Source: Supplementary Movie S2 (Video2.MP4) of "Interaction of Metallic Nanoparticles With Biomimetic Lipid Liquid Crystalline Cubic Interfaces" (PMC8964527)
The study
The authors build cell-free model membranes from cubosomes (water-dispersed lipid particles of glycerol monooleate, about 240 nm across, with an internal cubic structure) and test how gold and silver nanoparticles interact with them.

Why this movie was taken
It is part of setting up the model, before any metal nanoparticles are used. A flat DOPC/DOTAP lipid bilayer on a solid support is imaged live by confocal microscopy around the addition of a cubosome dispersion, probably at a low concentration (0.05 mg/ml; the file has no descriptive caption, so this is unsure). Green: β-Bodipy, the bilayer dye. Red: Cyanine 5 PE, the cubosome dye. Three panels of the same field: left green, middle red, right both overlaid, where colocalization looks yellow. Scale bar 50 µm. No clock is printed and the frame interval is not given.

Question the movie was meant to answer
How do the green and red signals on the support change over time when cubosomes are added?

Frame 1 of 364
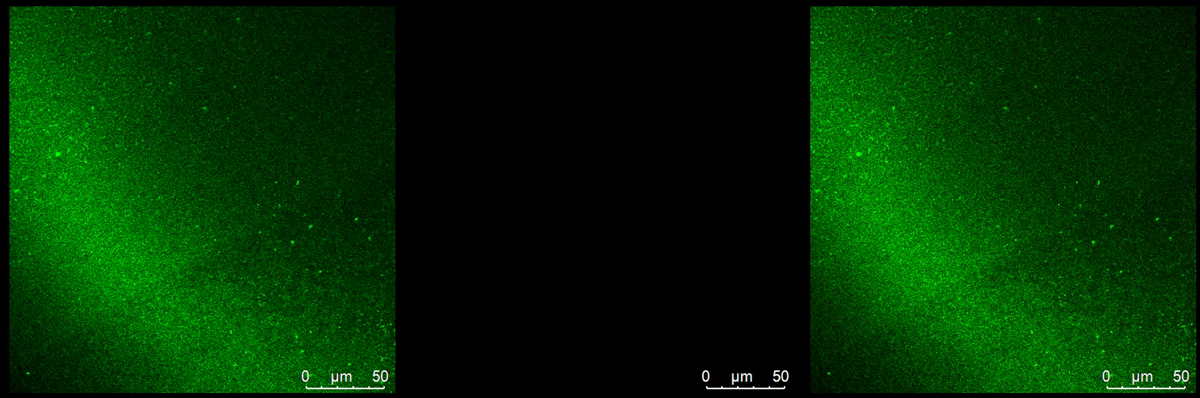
The system is a cell-free model of a membrane meeting a lipid particle. A flat bilayer of DOPC and cationic DOTAP lies on a solid support. Both lipids have unsaturated oleoyl chains, so such bilayers are normally fluid at room temperature, with lipids and the β-Bodipy dye diffusing sideways within the sheet. The cubosomes are glycerol monooleate particles in which one continuous, highly curved bilayer folds around two networks of water channels, and Cyanine 5 PE marks their lipid. The experiment asks whether they settle intact on the bilayer, merge or swap lipids with it, or strip it from the support; DOTAP's positive charge may help attract them.

For now the bilayer is essentially alone. β-Bodipy forms a continuous, finely grained signal without obvious holes or sharp edges, consistent with a mostly intact sheet. Its broad brighter band probably reflects a bilayer slightly tilted through the optical section, since this fluid mixture is not expected to separate into domains. Scattered bright puncta are probably vesicles that never ruptured into the sheet, or small lipid aggregates. Cyanine 5 is almost absent, with only a few specks barely above background, so cubosomes either have not been added or have not reached the surface in detectable numbers.

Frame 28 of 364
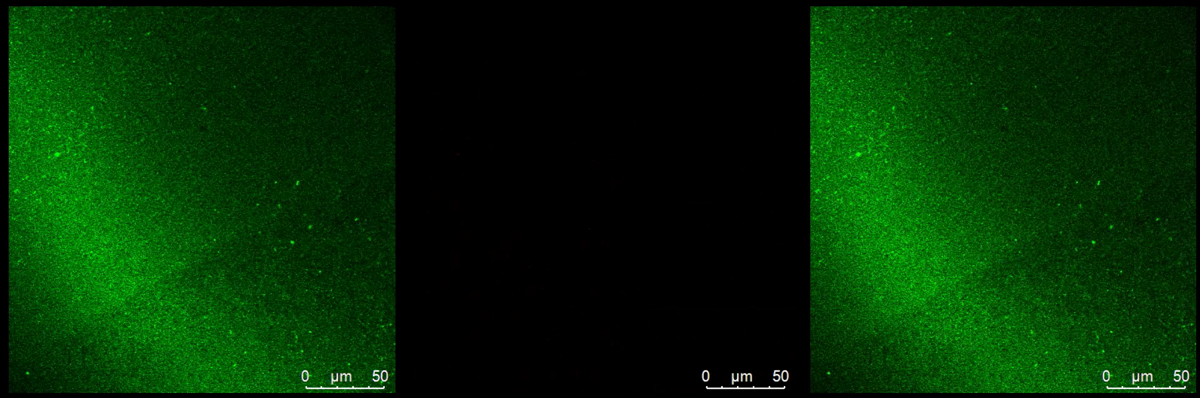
The bilayer remains a largely undisturbed sheet, and nothing here shows cubosomes acting on it. Cyanine 5 stays near background, with only faint specks that do not build up, so few or no labelled particles have reached the imaged plane.

β-Bodipy still forms a continuous signal with no holes opening. The bright band changes shape slightly and a faint oblique step across it becomes clearer, while the brightest puncta keep their positions. The lipid structures have therefore not slid sideways as a group. A small change in focus across a tilted or uneven bilayer is the likeliest cause, though local lipid redistribution cannot be excluded.

The fixed puncta are probably unruptured vesicles or aggregates held on the support or bilayer, since free vesicles would drift away. Their immobility does not mean the sheet is rigid: lipids can exchange places within an evenly labelled bilayer without changing its appearance.

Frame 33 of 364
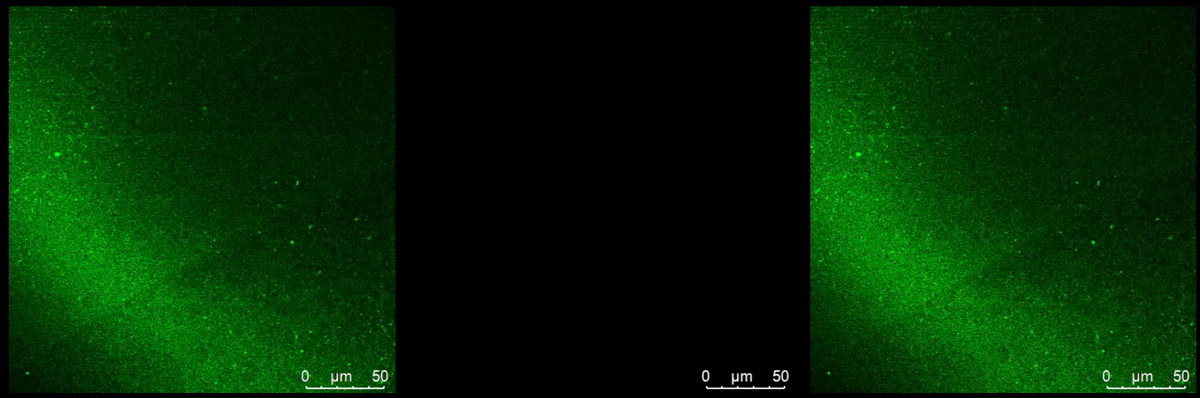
The bilayer comes through a brief mechanical jolt intact and still shows no response to cubosomes. Just after the previous frame, β-Bodipy signal dropped out and returned in sharp stripes along the scan lines, far too abruptly for lipid to leave and re-form a sheet; the support was probably shaken in and out of focus. Pipetting in the cubosome dispersion could do this, but the frames do not show the addition itself.

The continuous signal has since returned with no tears or bare patches. The bright band has shifted and narrowed while the brightest puncta keep their places, which strengthens the earlier reading of a tilted sheet crossing the focal plane rather than lipid flowing or separating. The puncta also appear firmly held to the surface.

Cyanine 5 remains near background. If cubosomes were just added, they have not yet accumulated detectably at the bilayer: 240 nm particles must first mix and diffuse through the liquid to reach it.

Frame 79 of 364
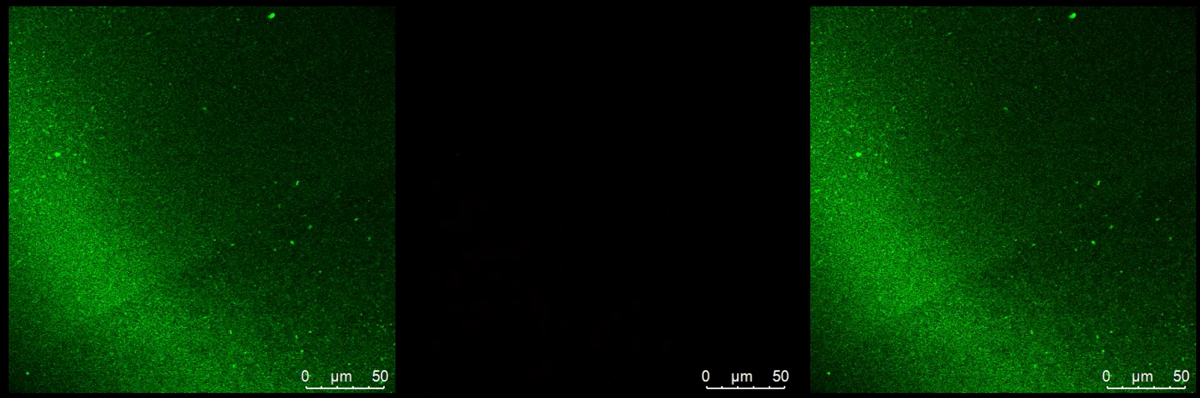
Cubosomes still leave no detectable trace on the bilayer: Cyanine 5 stays near background, with faint specks that flicker without accumulating. The β-Bodipy sheet remains continuous, and the modest changes in its bright band and oblique step look like small focus shifts, not lipid loss.

The one real event is the arrival of a bright, β-Bodipy-rich body, a few micrometres across, at the field's edge. It creeps roughly 20 µm along and into the field, then slows almost to a stop, while the established puncta hold their places. It is probably a vesicle or lipid clump carried by a weak current close to the surface, perhaps left over from the earlier disturbance. Its slowing could mean that the current faded or that it began to stick. Without detectable Cyanine 5, it is more likely bilayer-derived lipid than a cubosome cluster. Not all lipid bodies here are therefore firmly anchored, although the sheet beneath shows no matching movement.

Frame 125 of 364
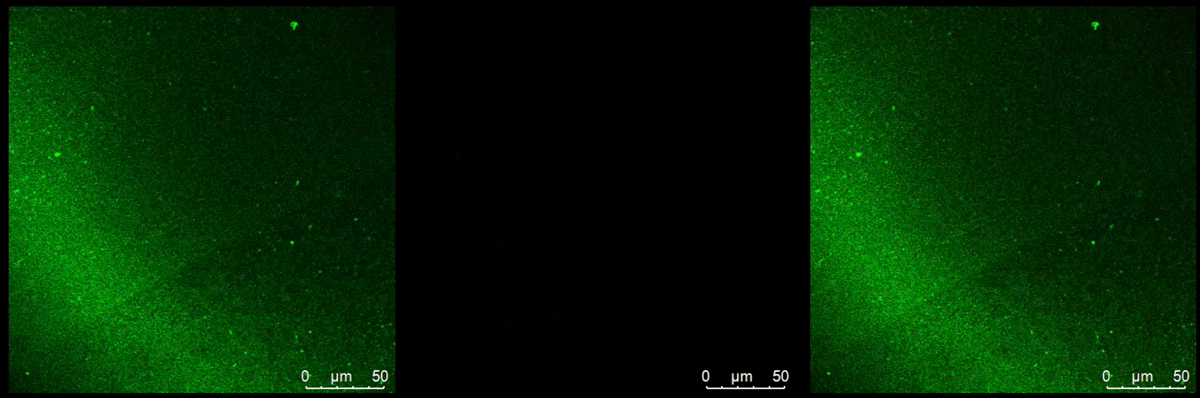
The bilayer still shows no response to cubosomes: Cyanine 5 remains near background and the β-Bodipy sheet stays continuous. The dark side of the sheet dims slightly and some puncta there fade. With the oblique step also varying in sharpness, a small focus change is likely, though slow bleaching could contribute; no bare patch opens.

The large β-Bodipy-rich body had not stuck for good. It rests at first, then moves about 15 µm farther into the field and slows again, while the anchored puncta hold still. This stop-and-go movement suggests a weak or intermittent current acting on a body that drags on, or briefly adheres to, the surface. Its outline changes from compact to more lobed, which fits a rolling or loosely held lipid clump better than a smooth, spherical vesicle. The sheet neither moves with it nor shows a lasting trail of lost or deposited lipid behind it, so any contact is probably too light to damage the bilayer.

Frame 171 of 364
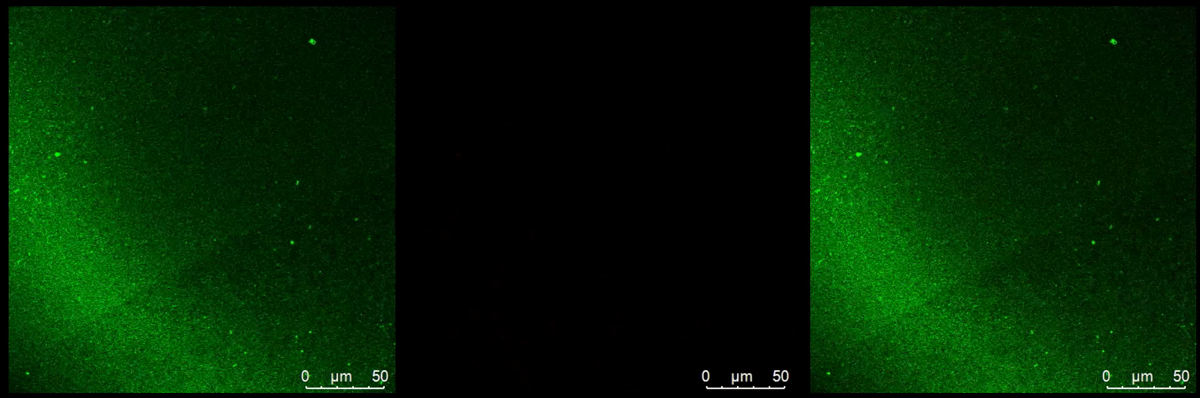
The bilayer remains continuous and still shows no cubosome-dependent change: Cyanine 5 stays near background, and no β-Bodipy-labelled area is lost. The sheet dims a little further, leaving β-Bodipy about a quarter below its starting level, while the corner beyond the bright band has become brighter since the start. That mix fits slow bleaching plus a drifting focal plane, and with no detectable cubosome lipid present, lipid exchange is an unlikely cause.

The oblique step stays in roughly the same place while its contrast varies. In a connected fluid bilayer, lateral diffusion should blur a simple difference in dye concentration. A fixed feature, such as a ridge or scratch in the support or a fold or edge in the lipid layer, is therefore a better guess, although the unknown frame interval limits this argument.

The mobile lipid body travels another 15 µm or so, mostly early in the interval, then nearly stops while the anchored puncta stay put. It goes from lobed to more compact, probably by rolling or turning, though some lipid loss or a focus change is possible. This third slowing again fits weak flow with intermittent surface drag, with no visible damage to the sheet.

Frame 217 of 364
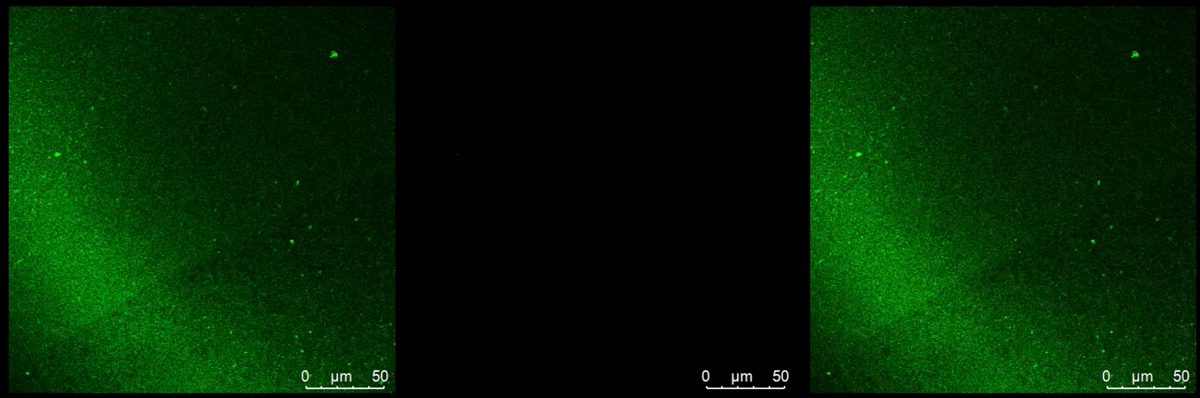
The first hint of cubosome lipid at the bilayer may be appearing, though it is barely detectable. Cyanine 5 forms a very faint haze late in the interval, mainly where the β-Bodipy sheet is brightest. A speck on the brightest anchored punctum is less telling by itself: a faint one has been there since the start, so it is probably mostly β-Bodipy bleed-through, but it roughly doubles late in the interval while the punctum's β-Bodipy stays level. A few adsorbed cubosomes, or labelled lipid passing from them into the bilayer, could produce both changes. Bleed-through into the haze would follow the same pattern, but the bilayer dye has brightened by only a few per cent, too little to explain a new haze easily. A signal this close to background needs to keep growing before it counts as binding or exchange. The sheet itself stays continuous, so no lipid is visibly being stripped away.

The mobile lipid body first rests, then travels about 15 µm midway through the interval and stops again, turning from compact to more lobed. Its return to a lobed outline favours a rolling, irregular clump over one that had lost lipid.

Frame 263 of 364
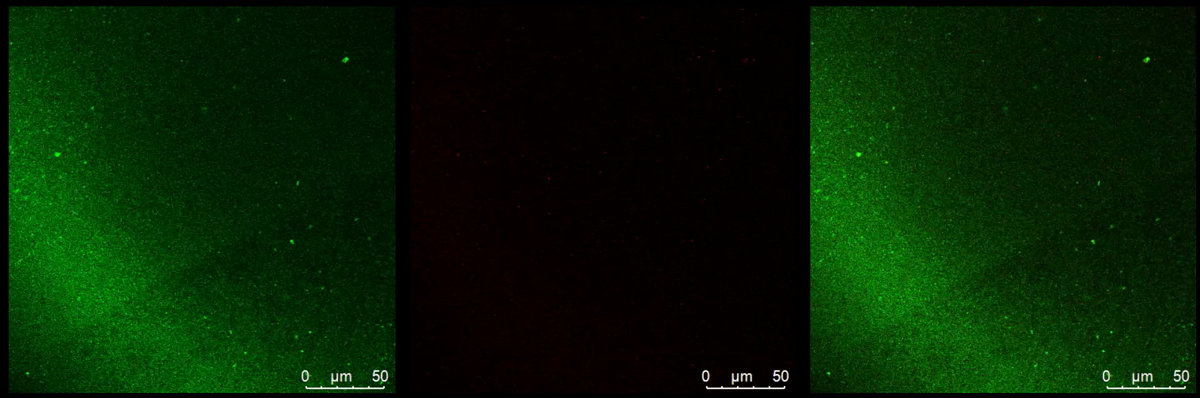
Cubosome lipid is now very probably reaching the bilayer. The Cyanine 5 haze that was only suspected before strengthens gradually, more so late in the interval, while β-Bodipy does not brighten, so bleed-through is a poor explanation. The haze follows the part of the sheet where β-Bodipy is strongest, which places much of it at the bilayer rather than evenly in the liquid above.

Small Cyanine 5 specks also become far more numerous, from one or two to over a hundred. Most change position between pictures and only about one in eight stays put, as expected of cubosomes or small clusters passing through the focal plane, but the one on the brightest anchored punctum persists. The smooth haze could be labelled lipid spreading into the fluid sheet, or many adsorbed particles too small and crowded to resolve; these frames cannot separate the two.

The sheet stays continuous, with no visible stripping, and its oblique step keeps about the same contrast. The mobile lipid body advances only about 8 µm, then stops.

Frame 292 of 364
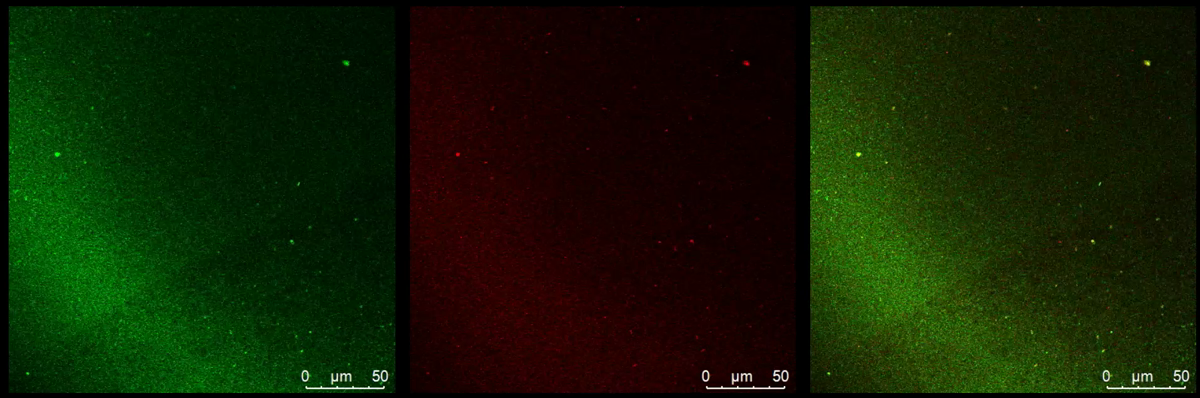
Cubosome lipid is now clearly accumulating at the bilayer. The Cyanine 5 haze strengthens nearly fivefold along the β-Bodipy-rich part of the sheet, while β-Bodipy dims by a few per cent, so bleed-through is effectively ruled out. The speed of the rise needs care: until about frame 267 each recorded picture is held for about four frames, and by frame 281 for little more than one, so uptake looks faster than it is. Counted per picture, the gain still increases, but by two- to threefold across the interval. Cationic DOTAP may help hold arriving particles, but the haze still cannot separate a dense layer of intact cubosomes from labelled lipid mixing into the membrane.

The pre-existing lipid bodies gain Cyanine 5 too. The brightest anchored punctum brightens progressively, as does the mobile body, which has crept only 2–3 µm, so both now carry both dyes. This gradual gain suggests repeated cubosome docking or continuing lipid transfer rather than one large cluster landing.

The β-Bodipy loss is mild and diffuse, and the oblique step persists. Bleaching, focus drift, dilution by incoming lipid or slight lipid removal could each contribute; no hole or bare patch shows outright stripping.

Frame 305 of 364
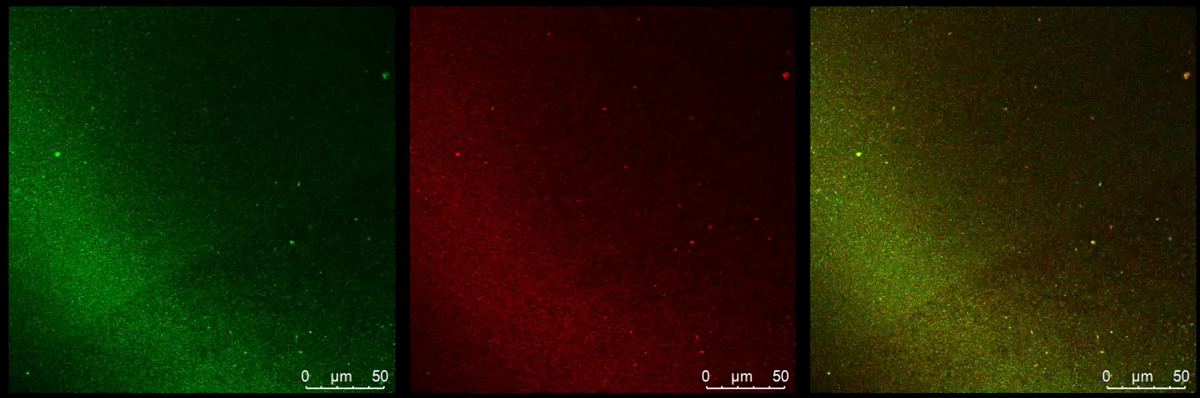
The bilayer keeps taking up cubosome lipid while its own dye hardly changes. Cyanine 5 haze rises almost frame by frame, by about three-quarters over the interval, both along the β-Bodipy-rich band and more weakly over the dim side. β-Bodipy stays level in the band and on the dim side, and falls clearly only beyond the band's outer edge, which looks more like a focal shift than a sheet losing dye. Labelled lipid is therefore being added without visible removal of bilayer lipid; one-for-one exchange is not shown, although a slow exchange could go unnoticed. The haze stays finely grained, which suits either mixed-in lipid or particles too crowded to resolve.

The brightest anchored punctum gains Cyanine 5 only as fast as its surroundings, so it has probably stopped collecting cubosome lipid of its own; the added signal may simply be the haze over it.

The mobile lipid body barely moves at first, then speeds up and travels about 25 µm to the field's edge. It loses β-Bodipy relative to Cyanine 5, perhaps by exchanging lipid with cubosomes, though its changing orientation or focus could contribute. Its renewed movement shows that docking has not fixed it in place.

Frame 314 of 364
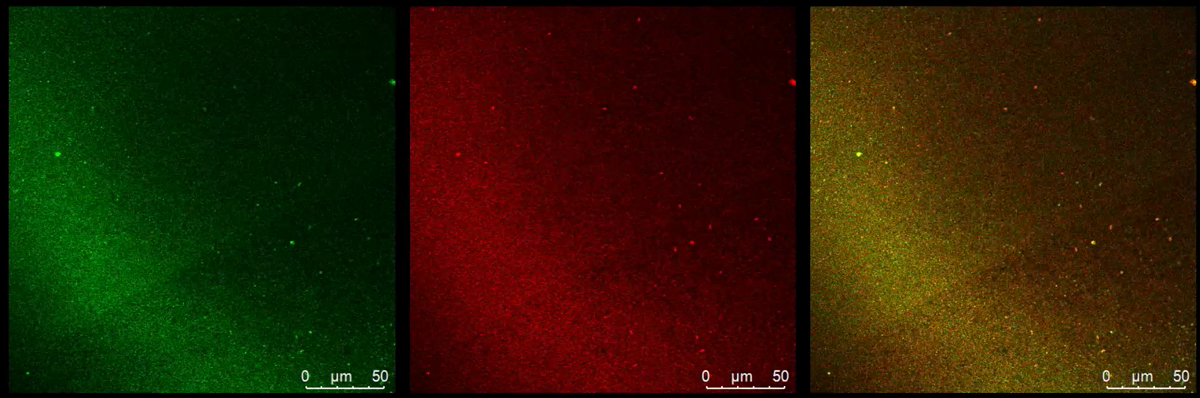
The bilayer is gaining cubosome lipid faster than it gains visible attached particles. Cyanine 5 haze climbs steadily throughout, by nearly half, and now covers most of the β-Bodipy-rich band and more of the dim side, while few new lasting puncta appear. Sparse, intact cubosomes landing one by one should first show as separate, persistent spots, so this smooth rise tilts the balance modestly toward labelled lipid spreading through the fluid sheet. That is plausible from other work: monoolein cubosomes fuse with DOPC supported bilayers, their dye spreading outward and raising the background (PMC6776645). Crowded, dim particles, or cubosomes in the liquid just above, could still contribute. A faint Cyanine 5 counterpart of the oblique step becomes clearer, placing part of this lipid at the same surface as the bilayer.

β-Bodipy stays level and no hole opens, so lipid arrives without detectable loss of the bilayer dye. The anchored punctum's Cyanine 5 rises only in step with its surroundings. The mobile body moves about 7 µm, mostly early, and is now partly out of the field.

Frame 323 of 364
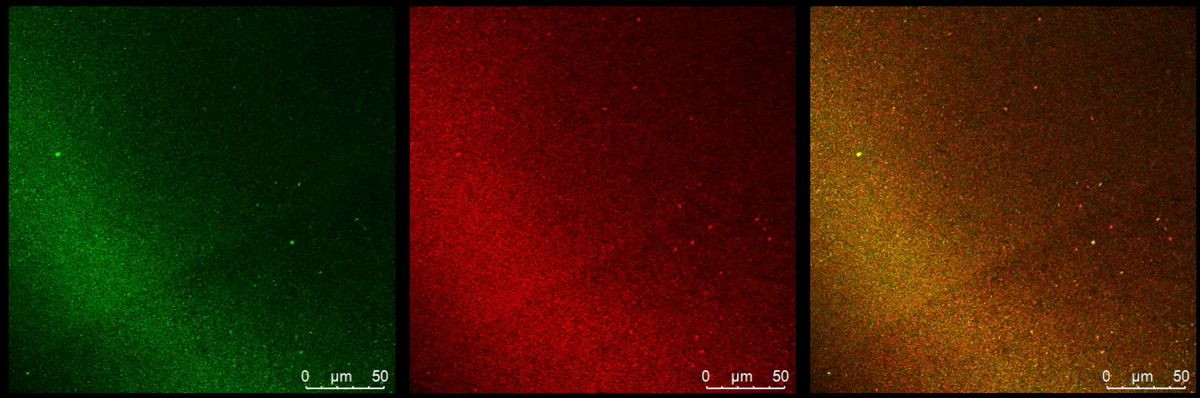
The bilayer keeps loading with cubosome lipid. Cyanine 5 climbs by about a third more, with the strongest haze at the end, while β-Bodipy weakens by about a twentieth and no bare patch opens. The balance of the two dyes therefore keeps shifting toward cubosome lipid, although their display levels do not give the actual proportions in the sheet. The oblique step becomes clearer in Cyanine 5 and is still visible in both dyes at the end, supporting a shared surface.

Cyanine 5 also extends farther onto the dim side than β-Bodipy does. Some of it may therefore come from cubosomes in the liquid or a thicker adsorbed layer, which tempers the earlier lean toward lipid mixing alone. Its longer wavelength, and so thicker optical section, could also contribute. Few lasting new puncta join the fixed ones.

The brightest anchored punctum looks β-Bodipy-rich as the sheet around it shifts toward Cyanine 5. It is perhaps a compact or multilayered lipid body whose inner lipid exchanges slowly with its surroundings, but its Cyanine 5 now nears the display's ceiling, so further gain could be hidden. The mobile body leaves the field at the start of the interval.

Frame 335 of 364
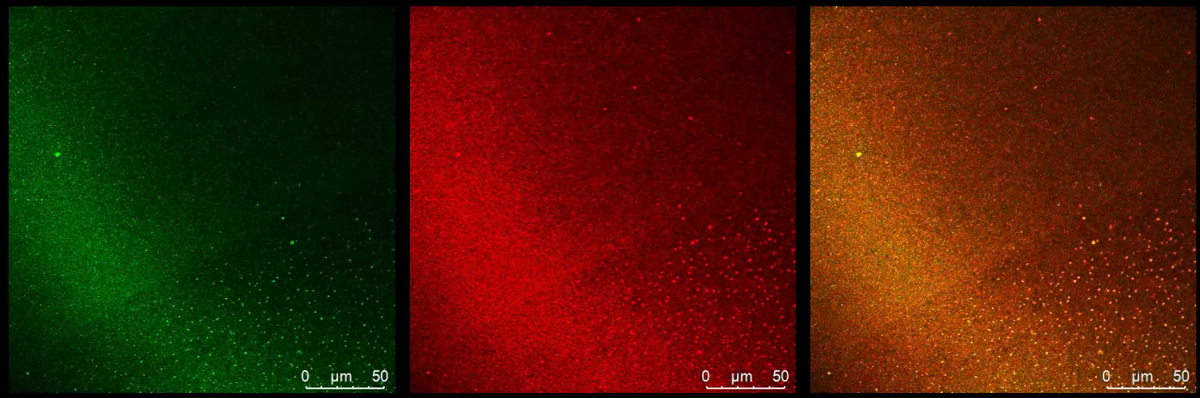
Part of the bilayer changes state: on one side of the oblique step, the smooth sheet gives way to many small spots carrying both dyes. Cyanine 5 spots show first; then, from about frame 331, β-Bodipy gathers at most of the same sites, and the spots multiply across that region, first away from the step, with neighbours about 5 µm apart. Because bilayer dye gathers in the spots as well as Cyanine 5, they are unlikely to be just cubosomes landing unchanged. Mixed lipid may be condensing at many sites in a loaded sheet. A well-supported alternative is docked cubosomes that persist and draw in β-Bodipy: once cubosome lipid saturates a supported bilayer, attached particles last longer and take up bilayer dye while releasing their own (PMC6776645). A focus change alone would not easily create so many new spots. The diffuse β-Bodipy falls only slightly, and no more between the spots than on the smooth side, so local depletion is not yet shown.

Across the step, the sheet stays smooth and keeps gaining Cyanine 5. The step therefore probably marks an edge between lipid regions that differ in composition, continuity or support contact, rather than merely a focus feature. The earlier picture of smooth uptake now holds for only part of the field. The frames cannot show whether bare support lies between the spots.

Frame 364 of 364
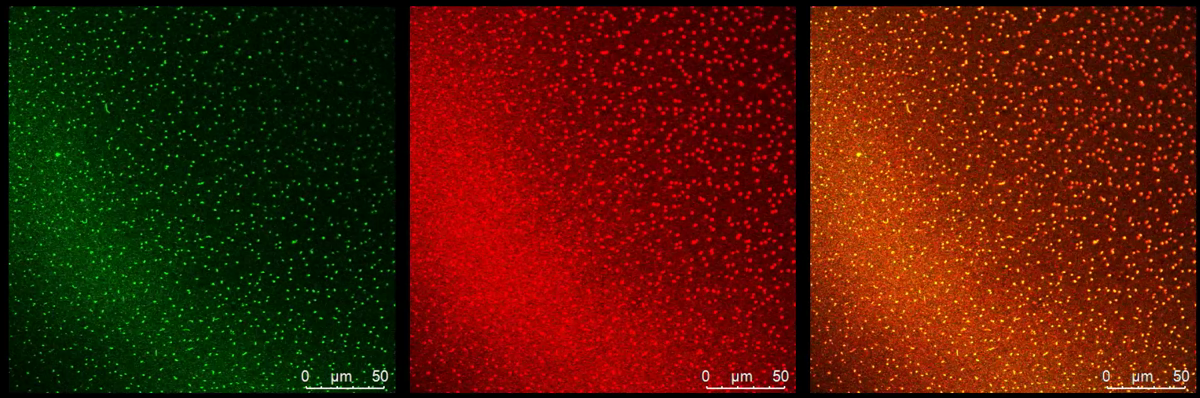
The rest of the bilayer now reorganizes too, so mixed-lipid spots span the field. The step first separates a spotted region from a smooth one; then, from about frame 340, faint spots carrying both dyes emerge on the smooth side. They appear first near the step and where the dim side meets the β-Bodipy-rich band, and last, near frame 352, in the dim corner farthest from both. Sites within each area are scattered, so onset sweeps across in a graded way without a sharp front. Cyanine 5 relative to β-Bodipy was already similar on both sides while only one was spotted, so different lipid loading alone does not readily explain the delay; support contact or lipid mobility may matter. The step thus marks a difference in timing, not lasting resistance, and it ceases to divide spotted from smooth membrane.

Both sides reach nearly the same density, about two spots per 100 µm². The spots then hold their positions and brighten, some as short rods or curves. Diffuse β-Bodipy between them falls by about a tenth while total β-Bodipy changes less, so bilayer dye is being gathered locally. Buds, tubules, aggregates or docked cubosomes taking up bilayer lipid could all do this. Cyanine 5 between the spots still rises, so cubosome lipid also remains in residual membrane or just above it. Whether bare support is exposed remains unresolved.

